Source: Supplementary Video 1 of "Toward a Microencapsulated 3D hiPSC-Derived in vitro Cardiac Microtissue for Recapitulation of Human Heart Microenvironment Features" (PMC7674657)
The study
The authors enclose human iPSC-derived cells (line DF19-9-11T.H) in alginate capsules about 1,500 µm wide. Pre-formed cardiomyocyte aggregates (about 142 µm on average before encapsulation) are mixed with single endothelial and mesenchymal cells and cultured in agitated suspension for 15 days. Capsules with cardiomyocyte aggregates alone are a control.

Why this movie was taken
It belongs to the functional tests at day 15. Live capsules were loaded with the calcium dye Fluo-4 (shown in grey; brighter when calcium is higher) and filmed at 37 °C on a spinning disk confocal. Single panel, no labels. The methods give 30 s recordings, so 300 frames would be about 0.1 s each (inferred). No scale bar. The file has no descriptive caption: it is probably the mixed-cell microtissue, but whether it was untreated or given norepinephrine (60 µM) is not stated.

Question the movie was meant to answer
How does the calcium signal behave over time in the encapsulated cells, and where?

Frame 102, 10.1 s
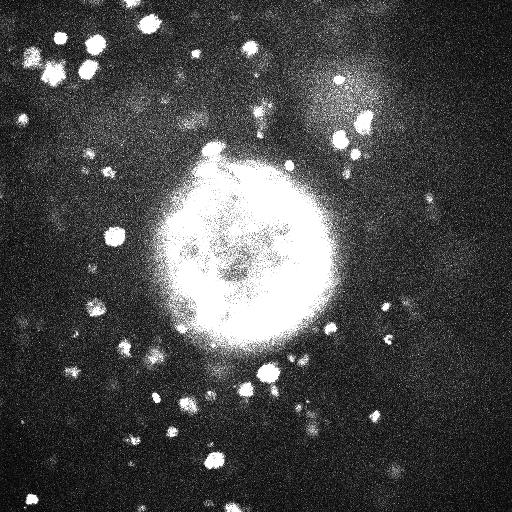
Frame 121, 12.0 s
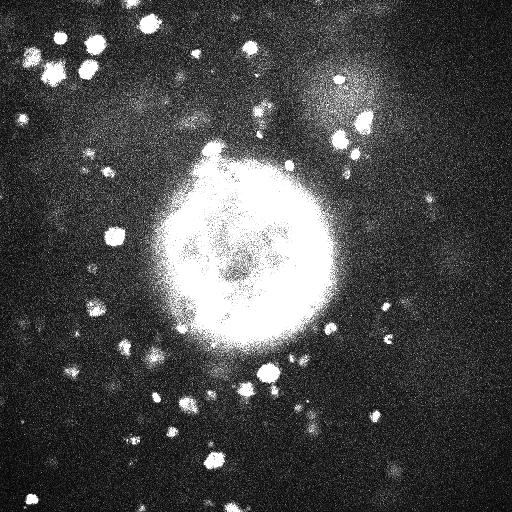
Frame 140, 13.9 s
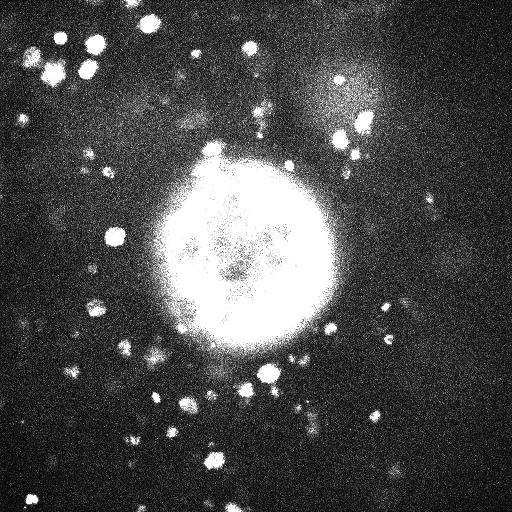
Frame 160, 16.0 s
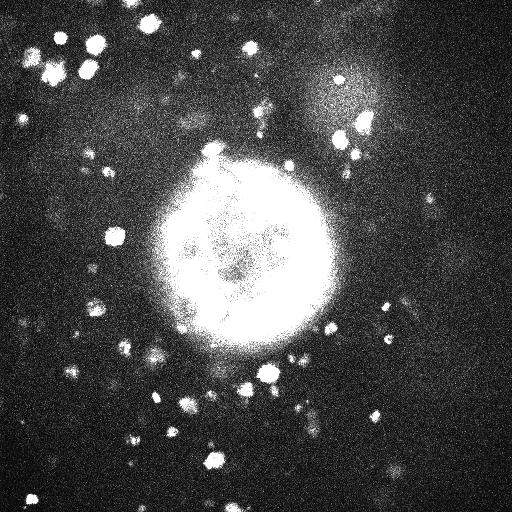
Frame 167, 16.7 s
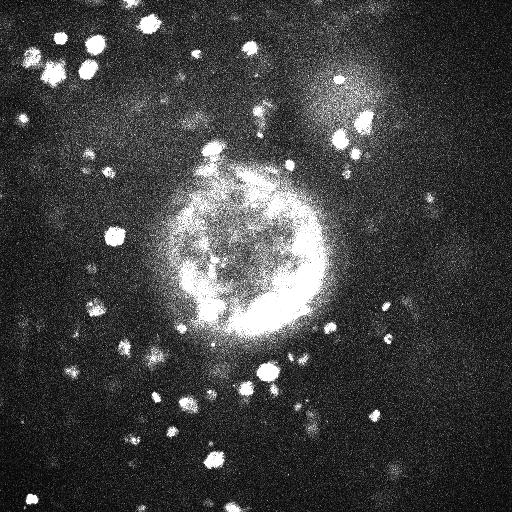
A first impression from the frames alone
A body outside the plane brightens slowly and at increasing speed, without beating. The frames and earlier measurements show this body roughly stable for about 10 s, then ending about 15% brighter, while the background and resting aggregate fade slightly. It is visibly brighter and better defined in the frames after 27 s than in those before 5 s. Its weak beat modulation looks like stray light. Bleaching would have the opposite sign. By inference it could be a second cell cluster with a slow calcium rise (store release and entry in non-myocytes, or light-induced calcium overload), dye gain, or a cluster moving into focus. If it holds cardiomyocytes, it would be a non-beating aggregate in the same capsule, meaning that two nearby tissues are uncoupled. Nothing in the background predicts this.

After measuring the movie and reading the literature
A blurred, non-flashing body slowly gains calcium-dye signal
Beside one regularly flashing mini-heart tissue, one blurred body that does not visibly flash becomes about 40% brighter in a calcium dye over the last 20 seconds of a 30-second movie while nearly everything else fades, but one example without a second dye cannot prove that its calcium rose.

First, what is missing. There is one body in one movie, with no second dye, depth scan, marker or changed light dose. That calcium rose is therefore an inference.

The movie shows a cardiac aggregate flashing every 1.95 s, which fits the paper's untreated condition. A blurred body lies above and to its right. With bright cells masked and background subtracted, its signal is flat for ten seconds and then rises from about 64 to 90 counts, about 40%; raw counts rise 18%. None of 299 control discs rises, nor do two other blurred discs, nor any of 56 in-focus cells, though many are partly saturated. The observation is confirmed.

The first reader proposed a test: a body coming into focus should narrow or sharpen. Its fitted height rises 36% while its half-width grows 1.3% and its edge exponent does not change. In-focus cells stay still. This makes a focus change unlikely.

The rise is uneven. By frames 140-190 the lower part has gained 10% and the upper part 3%, and later the upper part catches up. The difference, 5.4 counts, is far outside 385 control discs. I first read this as several sources responding in turn. A direct comparison did not support that as the only reading: a uniform brightening plus a shift of about one pixel, later reversed, fits the early windows equally well. A separate source fits somewhat better in two later windows. Either way, the body itself must brighten by about 10% and then by a third.

The body is not perfectly silent. It carries a modulation of about 1% at the aggregate's frequency, slightly more than empty gel at that distance. Because this stays near 0.8 counts while the body brightens, stray light is the likeliest source.

The best reading is a slow calcium rise in this body, at 0.75. Stress, light and ordinary non-myocyte signalling remain open as triggers; the silence of other measured cells speaks against a general light effect. The nearest known result is the slow, sustained rise in cardiomyocytes beside a killed cell (PMC7771078). The 'two uncoupled tissues' idea is unsupported: the body's cell type is unknown, and separation by gel would make uncoupling expected.

None of the paper's six figures shows the event, and its analysis selects aggregates and normalises each to baseline. The event is real and unreported in what I read, but of modest interest.

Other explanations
1. Body moving into focus, or field focus drift. For: it is out of focus and may shift laterally by about 1 px. Against: the same light in a smaller disc would need about 14% narrowing; it widens 1.3% with unchanged edge exponent; the rest of the field does not move or brighten. 0.07.
2. Small movement of the body, or a second object drifting in. For: about 1 px shift explains the early unevenness as well as a second source does. Against: every motion fit still needs a brightening of 9-11% early and 33% late; nothing dims behind the increment. As the whole cause 0.06; as the cause of the unevenness about 0.4.
3. Dye entry or cleavage. For: cells were recently loaded. Against: flat 10 s, then accelerating, only here; dye washed out. Not directly tested. 0.07.
4. Stray light, background or bleaching. For: the 1% beat is probably stray light, since it does not grow with the body. Against as the cause of the rise: resting frames show it all. Below 0.02.
5. Ordinary calcium signalling in endothelial or mesenchymal cells. For: such cells are in the mixed capsule. Against: no recovery filmed, no marker. About 0.3 of the calcium account.
6. A cardiomyocyte aggregate that stopped beating, 'two uncoupled tissues'. For: several aggregates share a capsule. Against: identity unknown, size partly blur; uncoupling across gel would be expected. About 0.2 of the calcium account, overlapping with stress.

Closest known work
Nearest opened: PMC7771078. After laser killing of one cell, Fluo-4 in neighbouring rat cardiomyocytes rises slowly, stays high, spreads at about 4-9 µm/s and interrupts beating; in fibroblasts the signal is about 20 µm/s and transient. Same: slow rise in a calcium dye without visible beat. Differs: rat 2D culture and deliberate injury; here 3D gel, no known injury, unknown cells, no scale, no demonstrated spread.
PMC11567556 (opened): light damage in stained gut organoids, by gene expression and function. Its references include Knight 2003 (confocal imaging, calcium transients and cell death) and Lavi 2003 (visible light and calcium in cardiac cells); titles only, not opened. Possible trigger is the same; no slow calcium trace in the passages I read.
Not opened: PMC7284308 (cardiac microtissues), PMC7646077 (spontaneous calcium activity in cardiac stem cells).
Left as new: one unplanned instance beside a beating aggregate in a capsule. 9 searches found no report of it.

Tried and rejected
- My first version's claim that two steps prove several sources: withdrawn. A shift model fits the early windows equally well.
- 'No beat': narrowed. About 1% modulation, 6 SE from zero, at the aggregate's frequency. Its slope, 0.0154, lies above the 0.0084-0.0139 of other sectors at similar distance. Probably stray light, as it does not grow with the body, but a very weak own response is not excluded.
- Focus, field drift, repeated frames, saturation, bleaching as the whole cause: checks.
- Positive control: an injected 5% beat reads 4.4 counts.
- Propagation speed: not claimed; no scale, and the late surge is nearly simultaneous.
- Bright right rim in the ratio maps: not used, baseline near zero there.

